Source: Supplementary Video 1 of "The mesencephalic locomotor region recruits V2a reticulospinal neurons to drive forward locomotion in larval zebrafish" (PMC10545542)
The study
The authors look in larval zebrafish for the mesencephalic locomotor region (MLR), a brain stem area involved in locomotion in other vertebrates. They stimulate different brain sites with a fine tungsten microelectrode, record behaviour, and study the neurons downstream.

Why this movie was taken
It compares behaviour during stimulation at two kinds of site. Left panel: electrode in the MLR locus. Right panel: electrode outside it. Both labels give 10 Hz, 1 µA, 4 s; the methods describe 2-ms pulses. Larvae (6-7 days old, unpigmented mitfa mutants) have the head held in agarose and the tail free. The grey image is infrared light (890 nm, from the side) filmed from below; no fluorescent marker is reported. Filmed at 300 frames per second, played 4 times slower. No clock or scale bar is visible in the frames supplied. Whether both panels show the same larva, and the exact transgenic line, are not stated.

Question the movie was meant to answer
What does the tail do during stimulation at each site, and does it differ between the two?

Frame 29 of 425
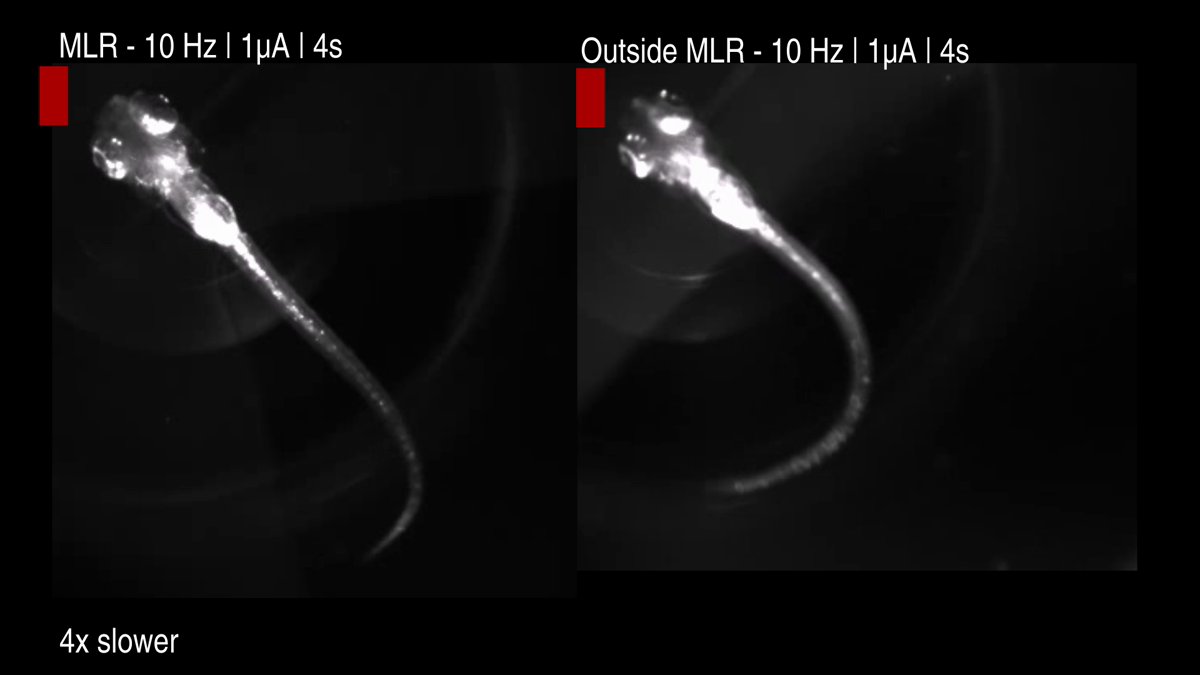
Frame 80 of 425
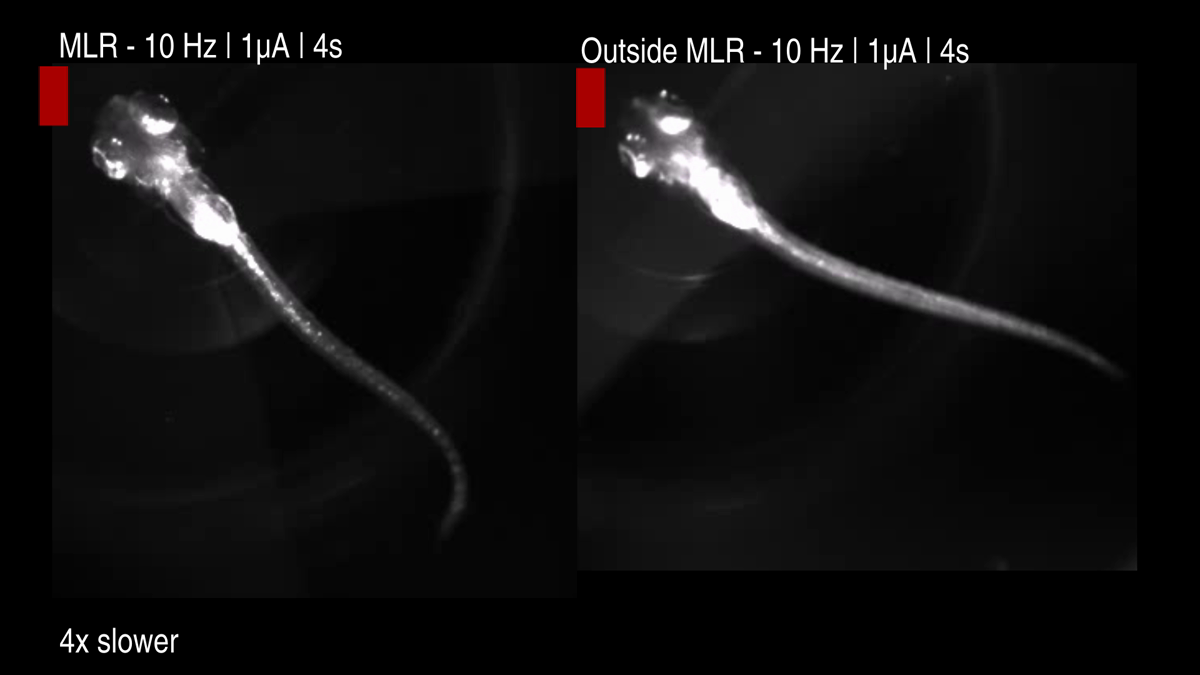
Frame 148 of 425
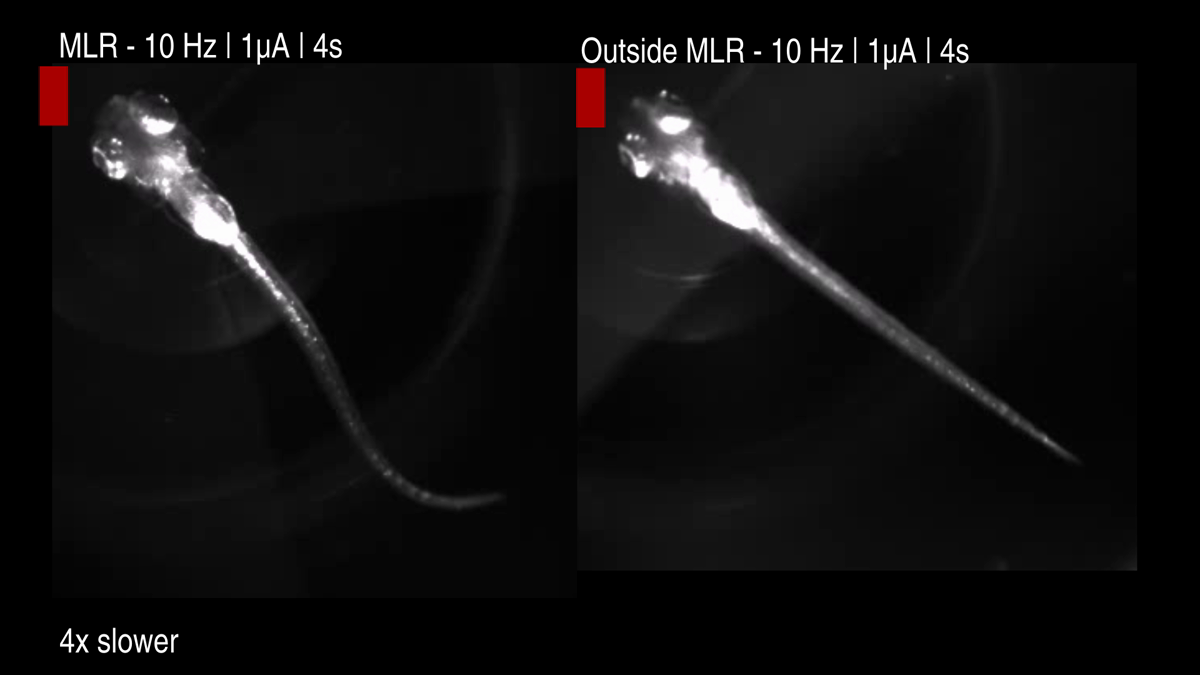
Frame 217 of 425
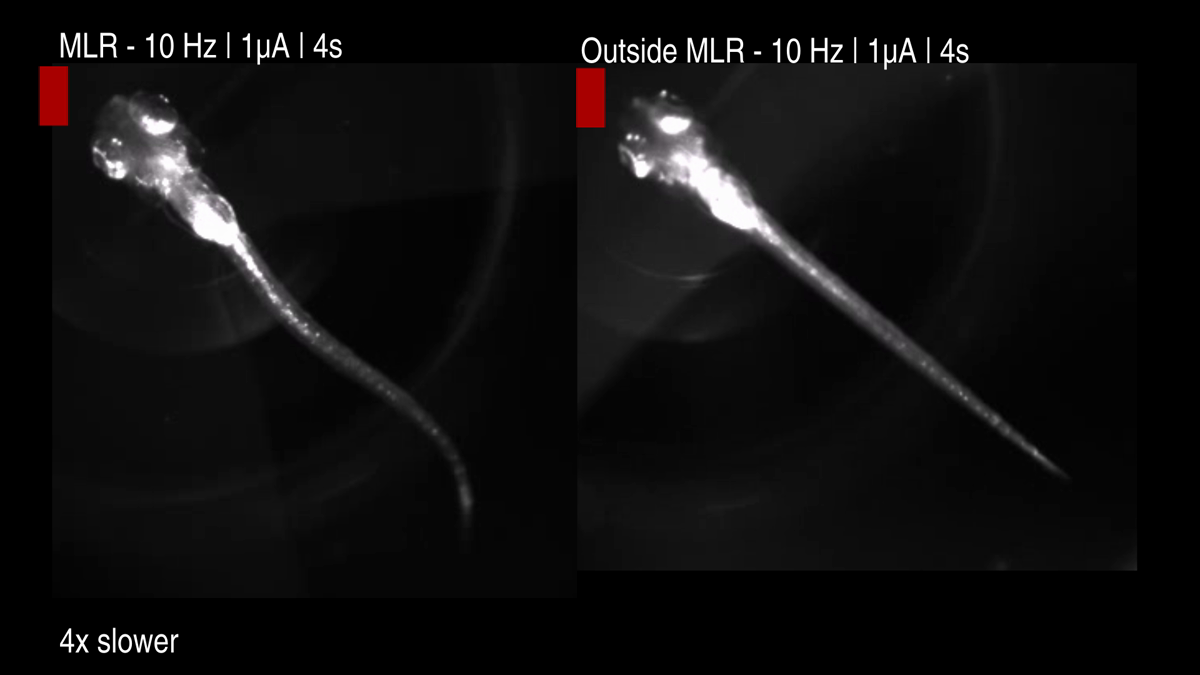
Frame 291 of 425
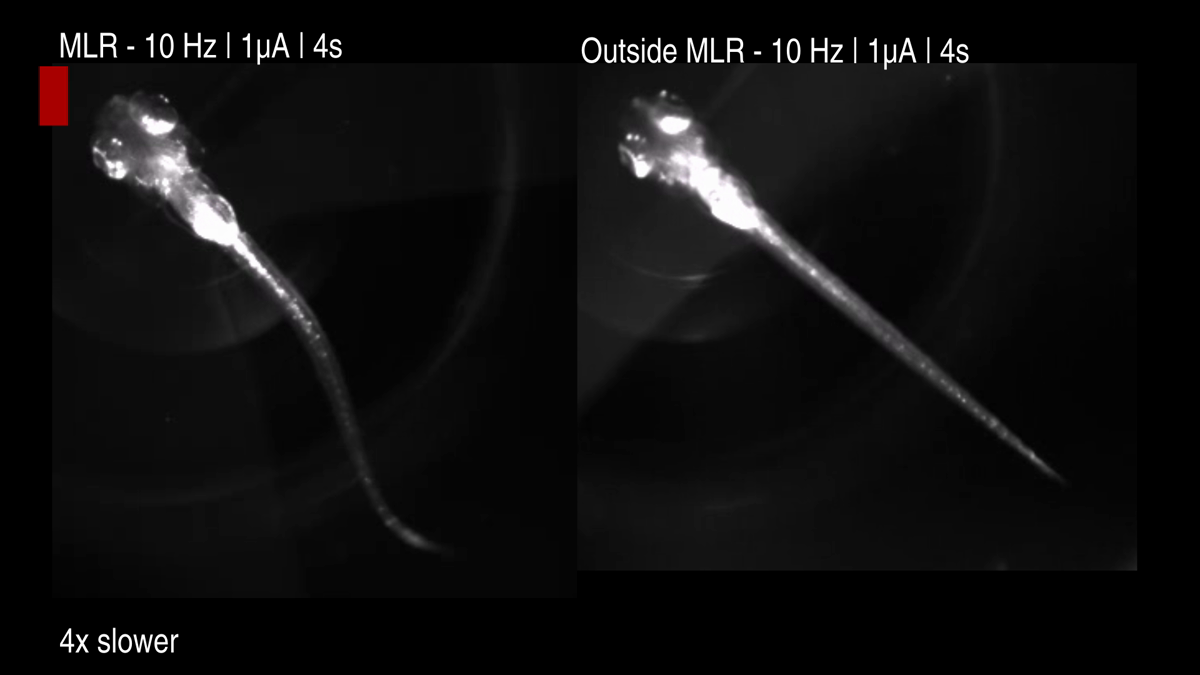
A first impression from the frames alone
Beat holds near two cycles per pulse, then slows to about 1.6-1.7 with large sweeps kept. In the full-rate record noted earlier, the tail beats at about 20 Hz for the first 1.3 s of a 10 Hz train, then slows to about 16-17 Hz while sweeps stay large to both sides (about 10 ms per frame assumed). The drop in tempo without a lasting drop in sweep suggests that rhythm and bend strength can separate under constant input. Early 2:1 entrainment giving way to a free-running spinal rhythm could explain it. So could adaptation of descending or V2a drive that sets tempo, with a first rate that matched by chance. The contact sheets sample too sparsely to show the rate on their own.

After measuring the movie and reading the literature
Fish tail beat slows during steady brain pulses
In one zebrafish larva in one trial, the tail first beat almost exactly twice per brain pulse and then slowed gradually to about 1.6 beats per pulse while the pulses stayed even, although its sweeps had grown larger rather than smaller.

What could not be tested comes first. There is one swim trial in one larva, the pulse rate does not change, and no neurons were recorded with it. The slowing is measured; its cause is not.

The missing piece in the first reading was a clock. Each pulse makes the left larva's head and eyes jerk, at frames 18, 28, up to 408: forty jerks, ten frames apart. They are absent before the train, and in the right larva they stop after twenty. They serve as a record of the stimulus and, at the labelled 10 Hz, show that the movie runs at an even 100 frames per second.

Against that clock the tail makes 1.98 beats per pulse (19.8 Hz, 23 beats) for about 1.2 seconds, then slows gradually to 1.63 (16.3 Hz, 21 beats). The period lengthens by about 21%. The sweep grows from about 21 to 30 degrees at the tip, mostly before the slowing, and then holds. So in this trial tempo fell without a fall in sweep. The tail stopped at about the last two pulses, while the head still jerked.

Was the early tempo imposed by the pulses? The beats keep nearly one phase for twelve pulses (R 0.79-0.91) and show no phase preference over the last fourteen (R at most 0.15). A steady rhythm that happened to run near 20 Hz would look the same: shuffling the observed periods gives as much concentration (p 0.11-0.41), timing scatter is no smaller than shuffled, and the phase slips slowly even early. The paper's 5, 10 and 15 Hz trains give 17.5, 18.7 and 17.7 Hz, which also speaks against pulse-set tempo. Later pulses may nudge single beats by a few hundredths of a cycle, on a post hoc test, but towards a different phase. I favour a slow loss of tempo-setting drive or excitability (about 65%) over early entrainment (about 25%). The site of any such loss is untested.

The source paper plots what is very probably this trial (Fig 3e; sixteen landmarks agree to 0.7 frame), but in the passages read it gives only medians per episode. Slowing within a swim is known in tadpoles and in zebrafish after tail shock, and separate V2a control of timing and amplitude is known. This is a new case of a known kind. Locking stays open: the head-jerk clock could be applied to the authors' other trials and to 7 or 14 Hz trains.

Side findings: the right train is 2 s, not 4 s as labelled; the left red mark ends two pulses early; Fig 3e's time axis or grey box appears off by about 9% (inference).

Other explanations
(1) Early true 2:1 entrainment, then escape: about 25%. For: 12 pulses, R 0.79-0.91; after 1.93-1.98 beats per pulse a single pulse interval gives 2.13 (near frame 88), as if correcting; a rhythm of random rate gives so high an R in only 4-8% of simulations. Against: shuffled same-rate rhythm does as well (p 0.11-0.41); residual timing scatter is no smaller than shuffled (p 0.46-0.88); phase slips from the start; early phase-correction correlation is weak (r -0.09 to -0.15, n = 11); the phase that later pulses pull towards is about 0.4 cycle away; published 5 and 15 Hz rates. Decisive test (change the pulse rate) not runnable here.
(2) Weak pulse-by-pulse nudging after the early phase (can coexist): frames 148-395, 24 pulses, amplitude 0.03-0.06 cycle, permutation p = 0.056, 0.001, 0.002 on three correlated read-outs. Post hoc. Early beats show no such modulation (p 0.22-0.98). A passive pulse kick is not fully excluded: the quiet right larva's tail moves about 0.5 px per pulse, while pulse 408 moves the left tail not visibly.
(3) Fading of a start-up burst: about 10%. Large bends fill frames 18-30, but tempo stays level for about 1 s afterwards.
(4) Uneven frame rate, dropped frames or aliasing: excluded by even 10-frame twitches; Nyquist 50 Hz.
(5) Tracking error: unlikely, three read-outs agree.

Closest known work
Nearest: PMC10545542 (source, opened): the same trial plotted, TBF as medians by pulse rate. Left as new: the measured time course, and beat phase against pulses read from the head twitch, in one trial.
PMC8966775 (opened, passages): larval zebrafish fictive swims after electrical tail stimulation start above 30 Hz and decelerate. Same: rhythm falling within an episode. Differs: brief stimulus, faster range.
PMC4635428 (opened, passages): Xenopus tadpole swimming frequency declines within episodes; a sodium-pump after-hyperpolarisation is linked to slower, shorter second episodes. Differs: species, no pulse train.
PMC6744451 (opened, passages): larval zebrafish V2a types for timing and for amplitude, a ready basis for tempo falling while sweep stays. Differs: cell recordings, no MLR train.
PMC5019149 (opened, passages): salamander MLR drives reticulospinal cells bilaterally; credits MLR with control of locomotor frequency; no beat-to-pulse locking in passages read.
PMC11407768 (abstract only): V2a subtypes for rhythm and output. PMC4835419 (abstract only): mechanical entrainment of lamprey oscillator models.
Nine searches gave no paper on MLR pulses locking 2:1 to tail beats and then slipping; subscription-only literature was not searchable.

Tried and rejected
Uneven playback or dropped frames as the source of slowing: rejected (even twitches; Fig 3e maps linearly). Red mark as stimulus clock: rejected, it ends before the last two pulses. Abrupt single step: fits worse than a line or logistic. Proof of early locking by shuffled-period surrogates: not reached. Proof of locking by a shared later phase-response curve: predicted phase does not match. Beat-to-beat alternation as a sign of pulse locking: lag-1 autocorrelation 0.26 and -0.14 early, no support. Pulse-line search on the tail was ambiguous; the head signal settled it, and it is absent before frame 17 and in the right larva after its train, so it is not a codec rhythm. Body-wave lag is similar early and late along the front and middle tail and shorter near the tip late (0.153 to 0.104 cycle); not followed up.

